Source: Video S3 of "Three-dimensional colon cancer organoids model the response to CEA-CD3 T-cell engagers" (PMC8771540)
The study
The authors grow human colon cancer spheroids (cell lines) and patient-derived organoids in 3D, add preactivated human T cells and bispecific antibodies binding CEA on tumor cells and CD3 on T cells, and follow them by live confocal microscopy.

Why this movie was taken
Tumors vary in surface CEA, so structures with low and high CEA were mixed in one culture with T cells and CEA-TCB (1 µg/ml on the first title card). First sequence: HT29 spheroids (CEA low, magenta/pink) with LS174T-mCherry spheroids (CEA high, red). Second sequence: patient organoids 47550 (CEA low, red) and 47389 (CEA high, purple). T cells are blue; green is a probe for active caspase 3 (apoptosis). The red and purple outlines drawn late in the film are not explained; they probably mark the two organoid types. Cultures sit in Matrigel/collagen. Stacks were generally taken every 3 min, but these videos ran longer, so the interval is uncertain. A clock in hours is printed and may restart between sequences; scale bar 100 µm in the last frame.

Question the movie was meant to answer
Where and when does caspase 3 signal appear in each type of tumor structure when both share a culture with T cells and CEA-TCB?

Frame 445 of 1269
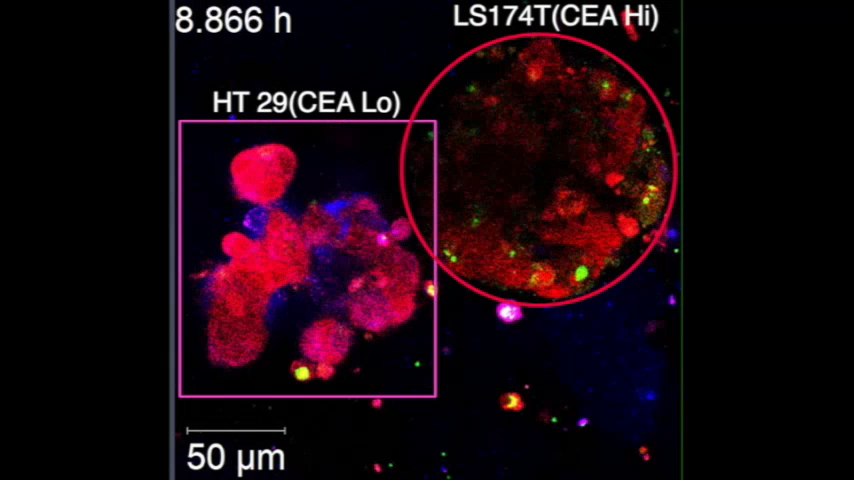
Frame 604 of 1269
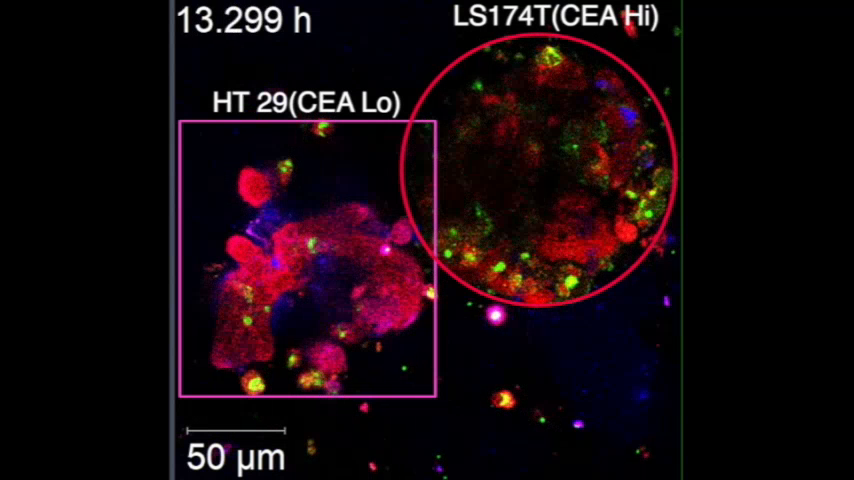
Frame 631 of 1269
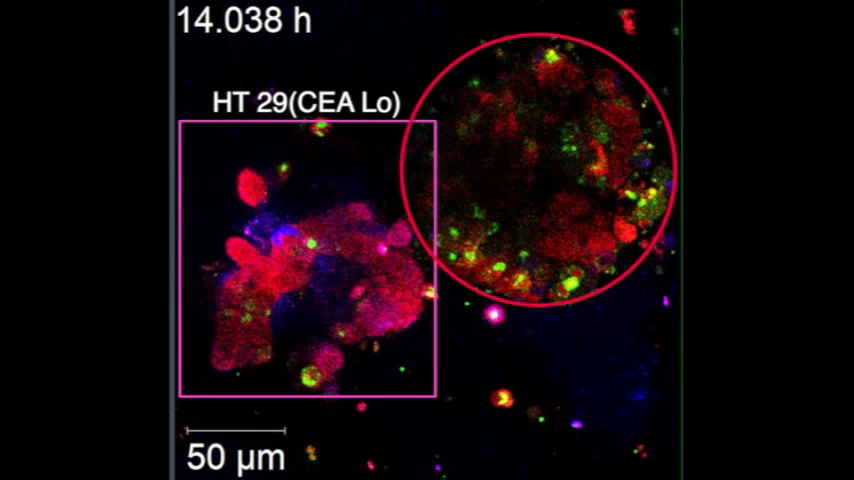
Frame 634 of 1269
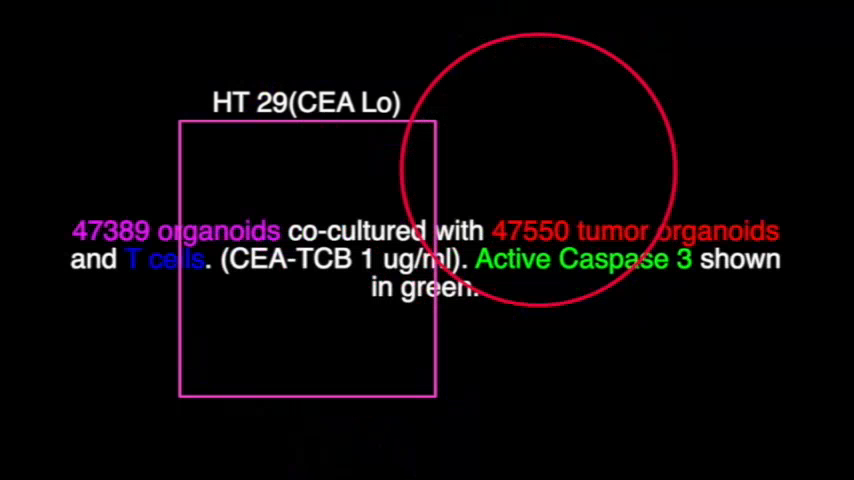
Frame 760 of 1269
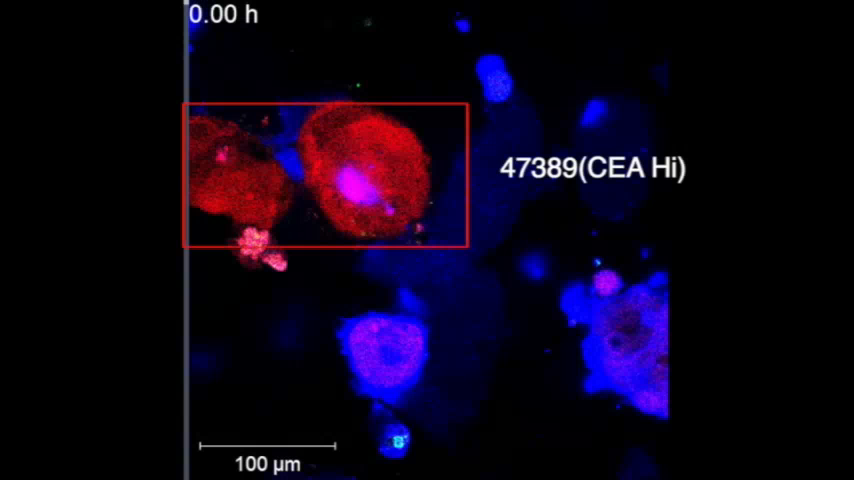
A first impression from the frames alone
Near-synchronous rise of caspase 3 in CEA-low and CEA-high spheroids at about 11 h. Between 10.5 and 11.6 h, caspase 3 spreads through the uppermost HT29 flank. It also appears as several spots in the left HT29 lobe, in a satellite cell below that lobe and beside the lowest lobe, while bodies multiply along the LS174T lower margin. Only one visible T-cell contact accompanies these HT29 sites. If CEA density alone set the timing, the two types should stay out of step. A shared step suggests a soluble signal crossing a threshold (IFN-γ, TNF or Fas ligand, inferred), a common wave of T-cell arrival above or below the plane, or a small shift in focus or detection.

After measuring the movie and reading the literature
Late death cluster in low-antigen tumor, not shared
In one filmed field, cells in the low-antigen tumor clumps switched on a death signal close together at about 10 to 12 hours, but the high-antigen tumor beside them was dying gradually throughout, so the film does not show both kinds answering one shared trigger.

Two tests the claim needs could not be run: onsets in the full 3D stack, and this field with cytokine blocked or with HT29 alone. The test that could be run, synchrony between the two tumor types, came out against it.

The first reader saw caspase 3 rise together near 11 h in CEA-low HT29 and CEA-high LS174T spheroids and proposed a shared trigger.

The HT29 rise is there. Caspase-positive area climbs from 269 px at 8.5-9 h to 1594 px at 11.5-12 h, then declines. Thirteen of 28 tracked onsets fall between 10.5 and 11.6 h. Many are neighbours or fragments: merging within 6 um leaves 9 of 19 (p 0.002-0.012), within 10 um 6 of 16 (p 0.07-0.22), within 14 um 5 of 13. Lobes start between 9.1 and 11.2 h. Drift and splicing are excluded. A gain step is unlikely because background stays level, although one reference body brightened about 18%.

LS174T does not share a step. It accumulates caspase-positive bodies from the second hour, is flat from 9 to 11 h and grows most later. It has 12 of 64 onsets in the window, not an unusual number (p 0.20 or more at every threshold). In fairness, a fitted acceleration falls at 10.7-11.1 h, so weak coupling is not excluded. The only other mixed field, the organoids, reaches half-maximum at 14.8 h in the CEA-low type and 21.7 h in the CEA-high type.

The statement about one T-cell contact is too low: 5 of 10 merged HT29 sites had a T cell within 10 um in the prior hour, though 2.9 were expected by chance. T cells over HT29 rise in the window in all nine detection settings, but only three reach p<0.05, and contacts after onset are at least as enriched as before it. Contact as the cause is untested.

The paper already gives the ordinary explanation. HT29 alone resists CEA-TCB, and one such field in Video S1 stays flat. Mixed with LS174T, HT29 deaths rise late (Fig 3C,D), and Fig 4B shows a co-culture rise between 11 and 14 h reduced by anti-IFN-gamma, not anti-FasL. Similar bystander killing is published for other engagers and CAR T cells. That IFN-gamma acted in this field is inference.

What remains is a possible one-hour cluster of HT29 deaths in a single field, whose significance depends on how neighbours are merged. It is a weak lead.

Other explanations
1. Shared soluble signal crossing a threshold in both types (about 8%). For: IFN-gamma dependence in Fig 4B; LS174T onsets go 3, 12, 8 around the window at threshold 60; fitted LS174T acceleration near 11 h. Against: LS174T burst p 0.20-0.99, zero-lag correlation -0.07, HT29 starts spread over 9.1-11.2 h, second mixed field not synchronous.
2. T-cell arrival and direct contact killing of HT29, no cytokine needed; HT29 has some CEA (Fig 1D) (about 15%). For: T-cell rise over HT29 in the window; 7 of 10 sites visited within two hours. Against: contact enrichment p 0.07-0.12; pulse p 0.031-0.43; similar T-cell counts at 0.5-1.5 h and 4.5-5.5 h gave no burst; HT29 alone resists CEA-TCB. Arrival above or below the plane cannot be tested.
3. Chance clustering of a few deaths, including neighbours and nuclear fragments (about 14%). For: p 0.07-0.32 when merged at 10-14 um. Against: separate lobes and satellites take part.
4. Focus, gain or detection change (about 3%). For: one reference body brightens about 18%. Against: stable background, no shift, object-by-object growth of several fold.

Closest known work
Nearest: PMC8771540 (source, opened): reports and plots the late HT29 bystander rise and its IFN-gamma dependence. Left as new: only a tentative one-hour clustering in one field.
PMC11967296 (opened, passages): CD3xHER2 bispecific eradicates distant HER2-negative tumoroids through IFN-gamma and TNF without T-cell accumulation; images every 4 h in the passage read.
PMC5570333 (opened, passages): BiTE bystander lysis at 18-48 h, cytokine-dependent and needing contact with activated T cells.
PMC10368531 (opened, passages): CAR4 T-cell IFN-gamma kills at a distance, including antigen-negative cells; different cells.
PMC8410835 (search abstract only): serial sublethal hits add up to delayed death; a contact-based lead.

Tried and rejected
First area measure carried an overlay baseline of about 1600 px; masked in a check. Unmerged onset counts overstated independence; merged in a check. First contact test (0.42 observed, 0.19 expected) shrank to p 0.07-0.12 after merging, and contact in the hour AFTER onset is as enriched (6 of 10, 2.9 expected, p 0.03), which argues against contact as the cause. The T-cell pulse, from one setting in a check, was repeated in nine settings and weakened. Reference bodies were not stable, so none supports the gain argument. The median-green background check in a check is zero throughout and tells nothing. Searches for synchronous onset waves returned only the source as relevant; the HT29 cytokine search found nothing useful.

